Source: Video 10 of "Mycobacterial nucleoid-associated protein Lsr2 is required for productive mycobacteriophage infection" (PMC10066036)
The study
The authors use live-cell fluorescence microscopy to follow phage infection of Mycobacterium smegmatis in single cells and populations, and test what Lsr2, a nucleoid-associated protein that binds and organises the bacterial chromosome, does in it.

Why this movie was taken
It follows Lsr2 itself in cells exposed to phage; a companion movie uses another phage, BPs. The M. smegmatis cells carry Lsr2 tagged at its native locus with the fluorescent protein Dendra2 (green). They grow in a CellASIC microfluidic chamber under flowing medium at 37 °C and receive a 1 h pulse of Fionnbharth phage (10^7 p.f.u. per ml) whose particles are stained with SYTOX Orange (red). Where the pulse falls on the printed clock is not stated. Single panel: phase contrast (grey) merged with fluorescence, widefield, ×100 objective. The clock (hours:minutes) runs from 00:00 to 14:00 over 85 frames, about 10 min apart. Scale bar 5 µm.

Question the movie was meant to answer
Where is Lsr2 in the cells over time, does its distribution change after exposure to the phage, and what happens to the cells?

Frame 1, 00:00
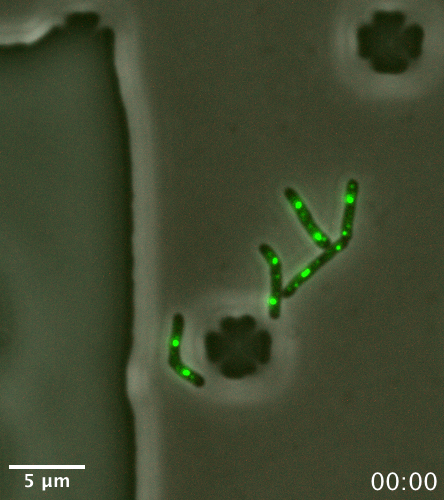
Mycobacterium smegmatis rods extend from their poles and divide by an abrupt snap that often leaves sister cells joined in a V. Inside each rod, Lsr2 bridges and compacts the chromosome; from other work it prefers AT-rich DNA, silences many horizontally acquired genes, and forms large complexes that split and move apart as the chromosome replicates and segregates. Phage exposure tests this organiser: an injected double-stranded DNA genome could offer new binding sites, and its replication could take over the nucleoid, relocating Lsr2 before the host survives or lyses.

At this point the cells look intact and uninfected. The rods are phase-dark with smooth outlines, roughly 4–5 µm long, and no distinct SYTOX-stained particle sits on any of them, although unstained or out-of-focus phage cannot be excluded. Lsr2-Dendra2 is concentrated in one or two bright foci per cell, with weaker spots and a dim haze along the nucleoid. Several rods hold two well-separated foci, probably on segregating chromosome copies. Two rods meeting at a sharp bend, each with a smaller focus near the junction, look like recent sisters; the kinked rod beside the pillar, with one focus in each arm, is probably also at or near division. This is the baseline.

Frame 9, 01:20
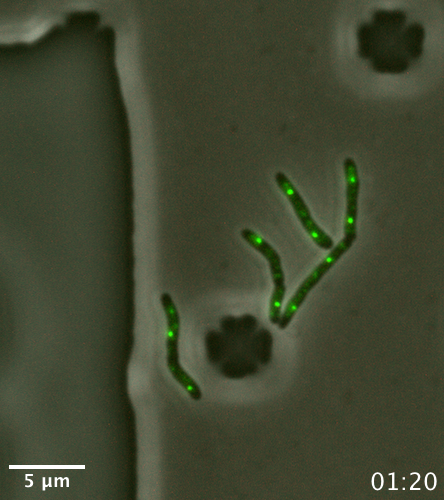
The cells are still replicating and segregating their chromosomes, and Lsr2 splits along with them. In the longer of the two rods joined at the sharp bend, the elongated Lsr2 focus resolved into two within 10 min, and these are now nearly 4 µm apart. In its partner, a single main focus became a close pair at about 00:50 and opened to almost 3 µm by 01:20. Separating this far within one cell body fits newly copied DNA being pulled apart with Lsr2 bound, more than random drift of a protein cluster. In the rods that began with two foci, the pair spread further as the cells lengthened by roughly 1–2 µm.

The foci have become smaller and dimmer. Sharing Lsr2 between daughter complexes could contribute, but unsplit foci dim too, so photobleaching or focus probably does as well. No cell shows a clear SYTOX-stained particle, lysis or completed division, so this remains an apparently uninfected growth cycle.

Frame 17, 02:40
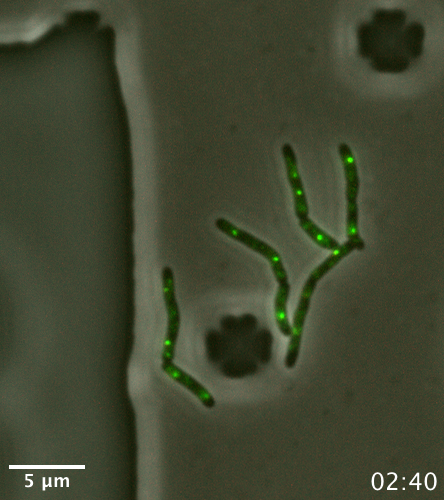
The cells are finishing division while their chromosomes enter another round of segregation. The rod between the V-joined pair and its left neighbour was straight at 01:30 and had kinked between its two Lsr2 foci by 01:50, as expected if the outer wall gives way and the sisters snap into a V. The bend in the pillar-side rod also sharpens, and the long pair's touching ends now slide past each other, so those two are clearly separate cells.

Lsr2 splits again, but not synchronously. In the rod curving beside the pillar, the focus in the outer half becomes a close pair by 01:50 and opens to about 3 µm, while the other stays single and the rod grows from about 7 to 9.5 µm. Both halves of the kinked rod gain paired foci by 02:10. This fits mycobacterial siblings starting replication at different times. One focus in the lowest long cell fades at 02:40, perhaps from defocus or early splitting. No cell shows a clear SYTOX-stained particle or lysis.

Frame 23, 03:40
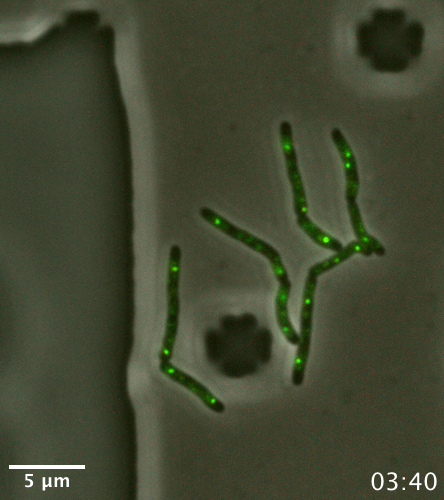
The colony is still in its normal chromosome cycle, and Lsr2 complexes are now splitting in most half-cells. The lowest long rod shows this best. Its gentle curve sharpens into a kink between the two halves from about 02:50, probably V-snapping at division. Its fading focus was early splitting, which settles the doubt at 02:40: a close pair appears by 02:50 and opens to about 4 µm. The other half splits only around 03:20–03:30 and reaches about 1.6 µm, again showing that siblings run on separate clocks.

Lsr2 in the inner half of the rod curving beside the pillar also becomes a pair by 03:10, while the pair in its outer half spreads from about 3.3 to 5.3 µm. In the rightmost rod, the focus in the outer half has just become a close pair. One half of the neighbouring kinked rod still keeps a single bright focus.

Lsr2 has not gathered at any new site, and I see no clear SYTOX-stained particle or lysis, so infection remains undetected here.

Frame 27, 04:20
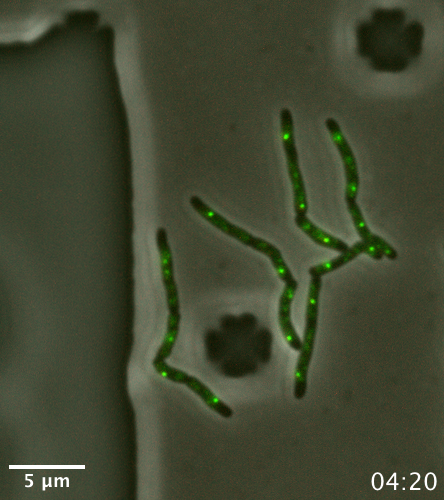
The cells are still growing and segregating chromosomes, and this interval shows how fast the step can be. In the outer half of the rightmost rod, the close Lsr2 pair opens from about 0.7 to 2 µm in the first 10 min, then slows to about 3.5 µm by 04:20. In other work on M. smegmatis, the major Lsr2 focus lies near the replisomes for most of replication and splits about 50 min after the origins do, then moves apart much as the segregation machinery does (PMC7858621). The quick opening here therefore probably follows DNA already being segregated, rather than marking the start of replication.

The last large single focus, in the inner half of the kinked rod, looks smaller at 04:20, but the weak signal about 1.5 µm away is not a clear second focus, so this half-cell still lags its sister. In the V-joined pair beside the chamber wall, one member bends abruptly at midcell between 04:00 and 04:10, as in V-snapping, while its outer Lsr2 focus resolves into a close pair.

No SYTOX-stained phage is detectable on the cells, and none lyses.

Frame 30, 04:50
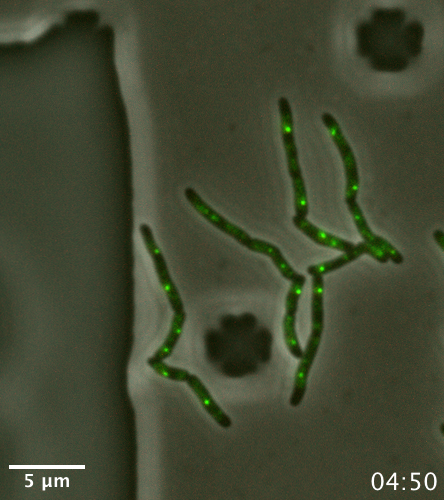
The cells are starting another round of Lsr2 splitting, with several half-cells close together in time. In the kinked cell lying along the chamber wall, the outer half's pair stays within about 1 µm until 04:30, then opens to roughly 1.8 µm by 04:40 and 2.5 µm by 04:50. The inner half's single focus becomes a pair by 04:40, so these siblings split only slightly out of step. The short pause followed by quick opening again fits Lsr2 riding on DNA that is actively segregated.

The long rod reaching away from the pillar kinks between two Lsr2-bearing halves from 04:30, probably V-snapping. By 04:50 each half appears to hold a pair, suggesting that a new round of segregation accompanies cell separation.

The last large single focus, in the inner half of the rod with the tall outer half, stays bright and undivided until 04:40 and resolves into a pair about 0.9 µm apart only at 04:50. That cell is the slowest of the group to reach this step. Lsr2 still follows the host cycle, no SYTOX-stained phage is detectable, and no cell lyses.

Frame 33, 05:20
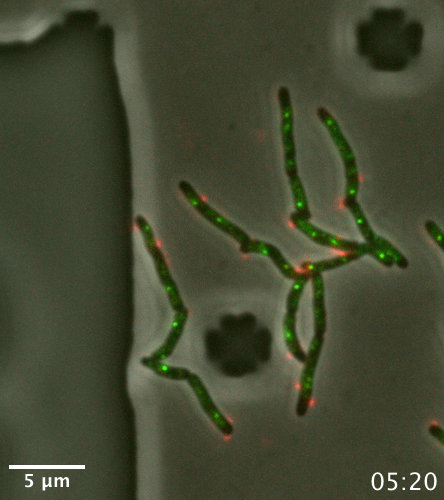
The phage pulse has now reached the cells, and Fionnbharth is attaching to their envelopes. No clear SYTOX-stained particles are present at 05:00; a few appear by 05:10, and by 05:20 they dot most rods, with a few faint ones still free in the medium. The SYTOX signal of the medium itself rises in the same steps, as expected if the phage-bearing flow has just arrived.

Particles sit along the cell sides but also at poles, division kinks and the crevices between touching rods. Growing wall or new poles might offer receptors, though crevices could simply trap phage. Particles at the tip of the lowest cell and at the kink of the long rod reaching away from the pillar are seen in both frames, as expected for stable binding; one between neighbouring cells is gone 10 min later. That long rod's sister ends step sideways by 05:10, supporting division there. A few cells near the outer end of the cluster show no distinct particle yet.

Lsr2 keeps its small nucleoid foci and does not gather beneath the particles. Attachment is visible; DNA injection is not yet.

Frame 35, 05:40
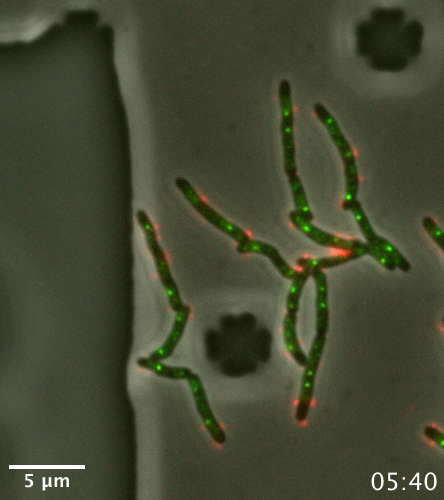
The cells are collecting more phage while still growing and segregating chromosomes. SYTOX-stained particles build up in the crevice where two rods lie nearly parallel near the junction of the cluster, and more stud the envelope of the rod along the chamber wall. At the tip of the lowest long rod, particles on opposite sides are joined by one at the pole by 05:40. A particle on the flank of the rod reaching away from the pillar stays put throughout, which supports firm binding. The one beneath that rod's kink is also still there but fainter at 05:40. Defocus, bleaching or DNA ejection could each dim a stained particle, so its brightness alone does not show that a genome has entered.

Lsr2 still behaves as host nucleoid protein. In the outer half of the lowest rod it forms a close pair by 05:30, still about 0.8 µm apart at 05:40, and in the inner half of the rod curving beside the pillar a pair about 1.1 µm apart is clear at 05:40. Lsr2 forms no large new structure, so if genomes have entered, they have not visibly reorganised it yet. No cell lyses.

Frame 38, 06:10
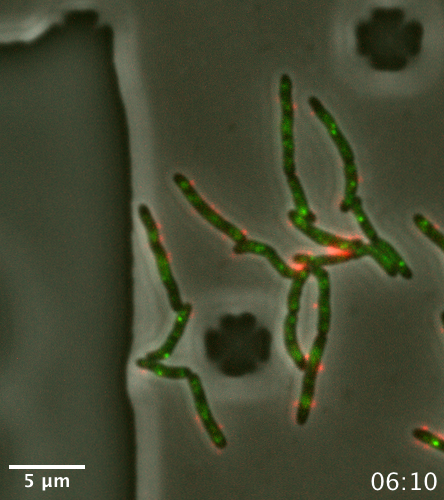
Lsr2 is losing its compact foci in many cells, the first departure from the host's segregation rhythm. The two rods forming the loop below the junction show it well: sharp spots at 05:40 weaken by 05:50–06:00 and become broad, dim patches by 06:10. In the rod along the chamber wall, Lsr2 spreads into an elongated patch near the attached phage. Lsr2 signal per unit cell area does not fall meanwhile, so the protein is being redistributed rather than bleached or lost. Defocus is not the general cause either: the rod between wall and pillar keeps two sharp foci about 2.5 µm apart, and the inner cell of the rightmost rod keeps one. Probably injected phage DNA, or its early gene products, are drawing Lsr2 away from its host sites about an hour after adsorption began. With neither phage genomes nor host DNA labelled, this remains an inference.

SYTOX-stained phage fill the central junction and dot the crossing of the looped rods, and one particle stays beside a loop rod from 05:50. Both attached and free SYTOX signal peak at 06:00 and dip by 06:10, so the roughly one-hour pulse is probably ending. Several tips still extend by about half a micrometre, and no cell lyses.

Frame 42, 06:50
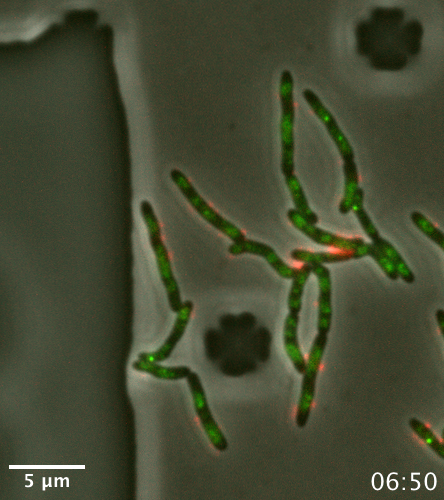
The cells are splitting into two responses. In many, Lsr2 no longer holds compact foci but fills broad patches roughly 1 µm or more across, separated by darker gaps. This is clear in the looped rods, the tall straight rod and the outer end of the lowest rod. The rod between wall and pillar keeps its inner focus sharp until 06:30, then loses it to haze by 06:40. Lsr2 signal per cell area rises slightly, so the protein is relocated, not lost. The authors' companion movie of labelled Fionnbharth DNA shows similar blocks separated by gaps, while their BPs movie keeps compact Lsr2 foci in the same setup. Lsr2 has therefore probably moved onto replicating Fionnbharth DNA, though phage DNA is unlabelled here.

The outer half of the long curved rod still follows the host rhythm: its Lsr2 resolves into two sharp foci about 1.2 µm apart at 06:40 and 1.6 µm at 06:50. Its inner neighbour, with no distinct stained particle, also keeps one sharp focus. Both argue against defocus. The curved rod's free tip advances about 0.6 µm, versus roughly 0.2 µm for the tall rod, hinting that infection slows growth. A phage-studded cell at the field's edge retains a bright focus, so adsorption alone does not predict reorganisation; nor does its visible absence protect, since the overlapping pair lacks stained particles yet has converted. No cell lyses.

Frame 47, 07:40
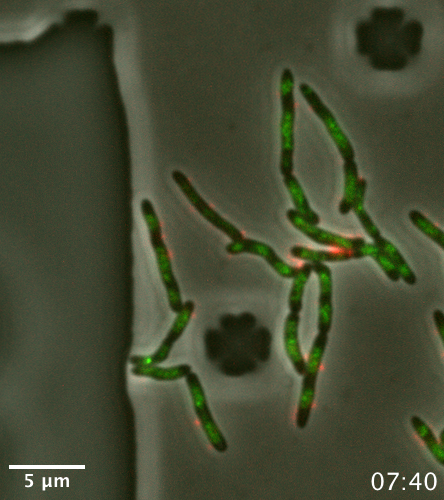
Phage infection has now carried one cell into the last stage of the lytic cycle. The outer half of the rod reaching away from the pillar still holds several Lsr2 patches at 07:20, but by 07:30 its Lsr2 signal has dropped by about two-thirds, leaving a faint, even haze. Neighbours keep their signal, so bleaching or defocus cannot explain this. The cell stays phase-dark and rod-shaped, yet by 07:40 its tip has drawn back about 0.2 µm and it is nearly a tenth narrower, as when turgor falls. Probably a phage holin has opened the membrane, and Lsr2-Dendra2 has leaked, been degraded or lost fluorescence, while the wall still stands. In mycobacteriophages, holins time lysis and endolysin and Lysin B break the wall (PMC3314691). This comes about 2 h 20 min after phage were first seen. Its sister keeps its Lsr2, confirming separate cytoplasms.

Elongation is stopping too: several infected rods' tips stall between about 06:40 and 07:20. The holdouts are converting. In the outer half of the long curved rod, the sharp Lsr2 pair blurs from 07:00 into a broad patch, and the phage-studded cell at the field's edge loses its bright focus by 07:10. Lsr2 stays compact near the chamber wall and in the inner cell of the rightmost rod, which keeps lengthening.

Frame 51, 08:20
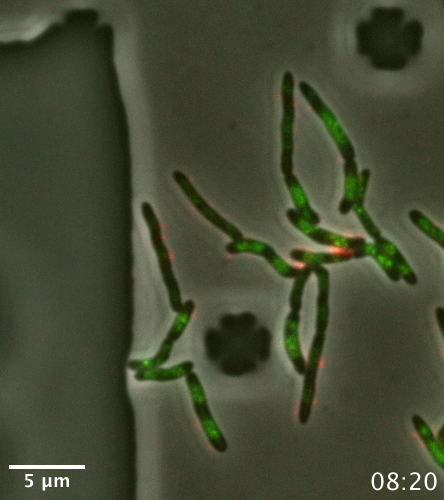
The loss of Lsr2 is now spreading through the colony cell by cell, each loss fitting within one 10 min step. The upper cell of the loop's right arm loses its patches by 07:50 and its counterpart in the left arm by 08:00. The tall rod's outer cell and the lowest rod follow by 08:10, then the rod along the chamber wall by 08:20. In each measured case roughly 60–70% of the Lsr2 signal goes and the rest is a faint, even haze. Both Lsr2 patches of the lowest rod vanish together, suggesting one shared cytoplasm, while the tall rod's sister keeps its signal. These cells also narrow by roughly a tenth, and tips draw back by 0.1–0.4 µm, as expected when turgor falls and the stretched wall relaxes. They stay phase-dark and rod-shaped, so the membrane has probably opened but the wall has not burst.

The losses so far come roughly 2 h 20 min to 3 h 10 min after the first visible phage, probably reflecting different infection times or cell states. Stained particles remain on the dimmed cells.

Other infected cells mostly keep broad Lsr2 patches. The compact focus near the chamber wall persists but weakens at 08:20. In the inner cell of the rightmost rod, Lsr2 instead splits into two foci by 08:00–08:10, so that cell is still segregating its chromosome.

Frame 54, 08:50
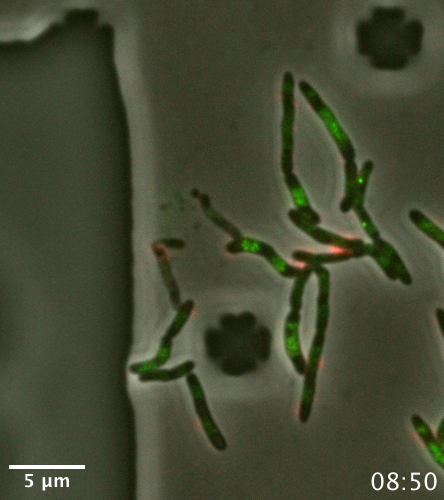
Infected cells now burst physically, an hour after the first of them lost its Lsr2. The outer half of the rod reaching away from the pillar had been dim since 07:30 but stayed phase-dark and rod-shaped until 08:20. By 08:30 it is pale and narrowed, with granular material spilled near its tip. The rod along the chamber wall, dimmed by 08:20, breaks between 08:40 and 08:50 into a pale stretch and a sharply angled dark piece. Its remaining Lsr2 haze falls by more than half at that step. Lysis thus has two visible stages: most Lsr2 signal goes first, probably as the membrane opens, then phage lysins probably weaken the wall until it gives way.

Lsr2 patches keep vanishing: the crevice rod and the overlapping pair dim by 08:40, and the lower rod beside the pillar by 08:50. The inner cell of the rightmost rod behaves differently. Its two Lsr2 foci stand almost 3 µm apart by 08:50, one in each half, and it bends between them, so it looks like a cell becoming two sisters and perhaps escaping productive infection so far. The focus near the chamber wall is no longer compact.

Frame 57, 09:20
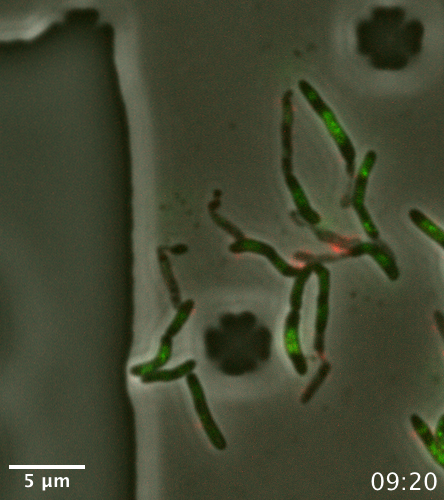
The cells are rupturing in a wave. The lower crevice rod and one of the overlapping pair turn pale by 09:00, the tall rod's outer cell and the lowest rod's outer part by 09:10, and the upper crevice rod by 09:20. The cell lying against the two short sister segments also goes pale by 09:10. Granules appear near several ruptures, and the lowest rod folds at a breach beside a septum, probably a weak point in the wall.

Lsr2 patches vanish from the tall rod's inner cell and the crooked rod's remaining sister by 09:00, yet both stay dark with only a faint, even label. That loss is not simple spreading of the same protein through the cytoplasm, since where the cells can be measured most of the signal is gone. A haze near the newly ruptured crevice rod suggests that the remaining Lsr2 escapes at bursting. Rupture follows patch loss by roughly 30–60 min in several cells, so the wall outlasts the first breach by a variable time.

The two short segments keep lengthening and retain compact foci until 09:10; by 09:20 both broaden, which could mean splitting, defocus or delayed infection.

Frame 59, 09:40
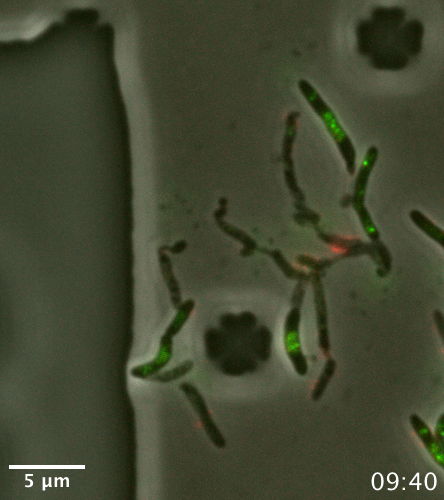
Lysis has become nearly synchronous. Five cells rupture within one 10 min step: by 09:30 the tall rod's inner cell, the crooked rod's remaining sister, the upper cells of both loop arms and the curved cell at the cluster's outer end have turned pale or collapsed. The crooked sister breaks mid-body, leaving only a thin strand. By 09:40 the two rods below the pillar, beside the wall, follow. Faint Lsr2 haze appears beside the curved cell and near the two rods' junction, supporting release at rupture, when lysins probably breach the wall.

The tall and crooked cells burst about 30 min after losing Lsr2 patches, but the loop's upper cells took roughly 90–100 min, so this delay varies. A cell at the field's edge has now lost its patches while staying dark, the state that preceded rupture elsewhere.

The loop's lower left cell keeps a dense Lsr2 patch. Both short segments show sharp foci again, so their 09:20 broadening was transient or defocus, not conversion.

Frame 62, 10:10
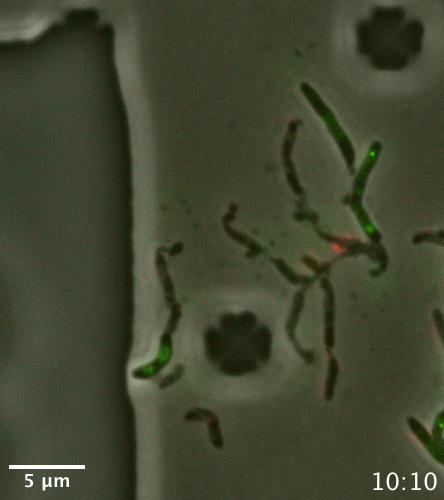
The late-infected cells repeat the sequence of Lsr2 loss first and envelope rupture second, and one shows both ends of it clearly. In the loop's lower left cell, the dense Lsr2 patch at 09:40 becomes a faint, even haze by 09:50, with about two-thirds of the signal gone. The cell stays dark and rod-shaped at 10:00, then collapses into a thin pale husk by 10:10, a delay of about 20 min. The small remaining Lsr2 signal falls again at collapse. Probably the membrane opens first and the wall fails second, as in the earlier cells.

The edge cell that had lost its patches ruptures by 10:00, as expected. The long rod near the upper pillar loses about two-thirds of its Lsr2 by 09:50 but remains intact, so it is probably next. Beside the wall, one half-cell shrinks by 09:50 while its neighbour keeps its patches, suggesting separate cytoplasms.

The two short segments stay dark, keep lengthening and retain foci, although the inner one broadens at 10:10. Its earlier broadening reversed, so this is not yet evidence of infection.

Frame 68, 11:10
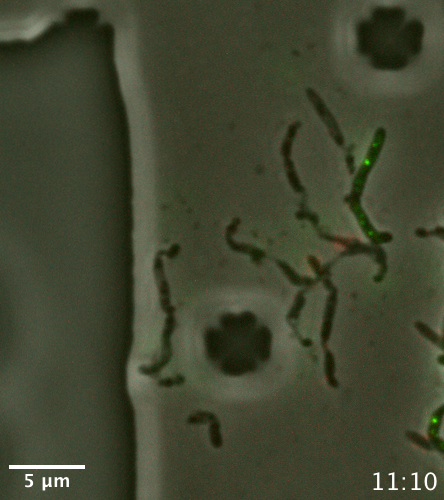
The last infected cells complete lysis while a few cells keep growing as if uninfected. The long rod near the upper pillar bursts between 10:20 and 10:30, about 40 min after losing most of its Lsr2, leaving a pale husk with debris at its inner end. The half-cell beside the wall repeats the sequence: its Lsr2 signal drops by more than half at 10:30, yet it stays dark and rod-shaped until 11:00, then collapses by 11:10. At the field's edge, a rod also ruptures by 10:30, while the curved cell touching it keeps a compact Lsr2 focus.

The two short segments remain intact. Both lengthen, the outer one by nearly 1 µm, and Lsr2 forms several small foci in both from about 10:50, so the inner segment's broadening at 10:10 was not conversion. This looks like chromosome segregation continuing, since the two have elongated in every interval after phage arrived and grew from one cell that kept its Lsr2 focus. That cell never carried a distinct stained particle of its own, but neither did the overlapping pair that lysed beside it. The segments may have missed productive infection, resisted it or become lysogens, since the parental Fionnbharth is temperate (PMC12172466); whether this stock keeps its repressor is not stated.

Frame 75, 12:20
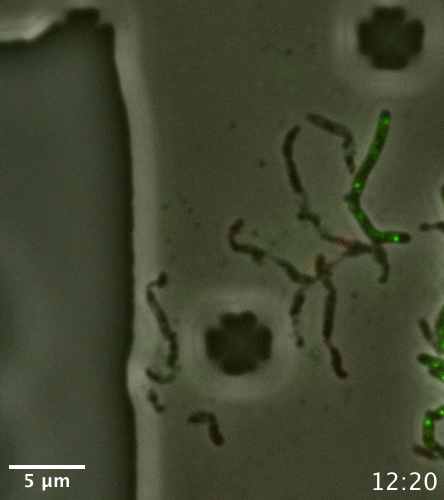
The surviving cells continue to grow beside their neighbours' ghosts. From 11:10 to 12:20 the two segments near the junction each advance their free tip by just over 1 µm, lengthening together from about 8.5 to 11 µm. That pace, a doubling in roughly 3–3.5 h, is close to the colony's doubling of about 3 h before phage came, and the pair has been lengthening throughout the infection. Lsr2 keeps small foci rather than broad patches: by 12:20 the outer segment has one near its tip and another near the bend, about 4.5 µm apart, and a bright focus occupies the extended end of the inner segment. This fits chromosome copies moving toward opposite cell ends.

More Lsr2-bright cells also extend in from the field's edge, so survival is not confined to this pair. The survivors have lasted about 7 h since phage first appeared, despite lysis next to them. Lysogen immunity or resistance would explain this, but flow may simply have washed progeny away.

The ghosts neither grow nor regain Lsr2; they only fold or shift passively.

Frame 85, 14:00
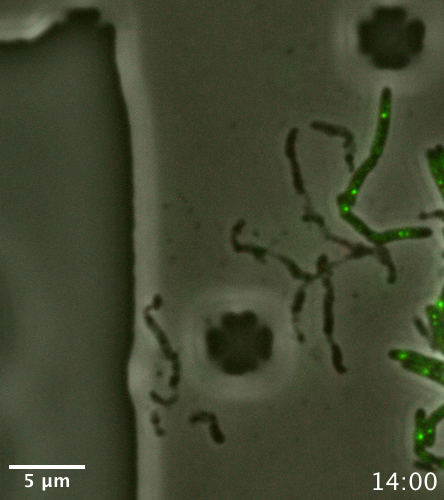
The survivors are dividing their chromosomes on the host's own rhythm and are starting to repopulate the chamber. From 12:20 to 14:00 the two segments near the junction together grow from about 11 to 14.5 µm, mostly at their free tips, and a cell entering from the field's edge advances its tip by nearly 2 µm. Lsr2 is segregating with the host chromosome. In the outer segment two compact foci sit over 5 µm apart, and a slight kink between them at 14:00 may be the start of V-snapping. In the inner segment the focus near the bend brightens from about 13:10, while the one toward the tip resolves into a close pair by 14:00.

Nearly 9 h after phage first appeared, neither survivor has shown the lasting broad Lsr2 patches, abrupt Lsr2 loss and rupture that marked killed cells, and neither stopped growing. Sustained compact foci therefore track survival in this Fionnbharth movie. They are not a general guarantee, since in the authors' BPs movie many cells lyse even though Lsr2 stays in compact foci. Whether Lsr2 helps or hinders the phage needs an lsr2 mutant to decide. The ghosts remain inert.

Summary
*M. smegmatis* grows from its poles and separates sisters by V-snapping, while Lsr2 organises each nucleoid. From 00:00 to about 05:00, compact Lsr2 foci split and moved apart with chromosome segregation, often out of step between siblings. SYTOX-stained Fionnbharth appeared at 05:10, dotted most rods by 05:20 and peaked at 06:00, bound to sides, poles and crevices. About an hour after arrival, Lsr2 began losing its compact foci (06:10) and spread into broad patches (06:50) without any fall in signal per cell area, probably by moving onto replicating phage DNA. Infected cells then stopped elongating. From 07:30, cell by cell, about two-thirds of the Lsr2 signal vanished within 10 min and measured cells narrowed or shortened slightly, probably as the membrane opened, while they stayed phase-dark. Rupture followed from 08:30, peaked around 09:30 and ended near 11:10, leaving ghosts. One cell kept a compact focus, segregated it, became two sister segments and kept lengthening throughout, from about 4 to 14.5 µm in total by 14:00, as other Lsr2-bright cells entered from the field's edge.

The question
The movie answers this largely. Lsr2 sits in compact, segregating foci before phage (00:00, 04:50), in broad patches after adsorption (06:50), in large dense patches in some late cells (09:40), and is mostly lost shortly before rupture. Most cells in the field lyse; a few keep compact foci and grow (14:00). Bleaching and defocus cannot explain the change: total Lsr2 signal rises while foci disappear, and in the companion BPs movie foci stay compact in the same setup. That movie also shows cells lysing with compact foci, so the redistribution is tied to Fionnbharth rather than to lysis in general. Phage DNA is unlabelled here, but the authors' movie of labelled Fionnbharth DNA shows similar blocks, and their caption for this movie describes Lsr2 moving to zones of phage replication. Whether Lsr2 helps or hinders the phage needs the lsr2 mutant.

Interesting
Lsr2 signal falls 20–100 min before rupture, with slight shrinkage of the cell. This suggests two steps, membrane opening by a holin and later wall failure. I am confident of the order and of the size of the drop, less of the cause: leakage, degradation or loss of Dendra2 fluorescence would look alike. A membrane-permeability dye, a pH-insensitive tag and holin or lysin mutants would test it.

Late-converting cells at 09:40 hold one dense Lsr2 patch near mid-cell, whereas many earlier cells held several smaller ones. The dense patch might be a single phage replication compartment, with patch number reflecting how many genomes entered. This is speculative, since few cells show it. Imaging labelled phage genomes together with Lsr2 across a range of phage doses would test it.

The two survivors are sisters from one cell that never lost its compact focus or stopped growing, although its neighbours lysed. It bore no distinct stained particle, but neither did an adjacent pair that lysed. It may have escaped adsorption by chance, resisted infection or become a lysogen. I am confident they survived but not why. Recovering and sequencing them, rechallenging them with phage, and using a repressor reporter or a strictly lytic mutant would separate these options.

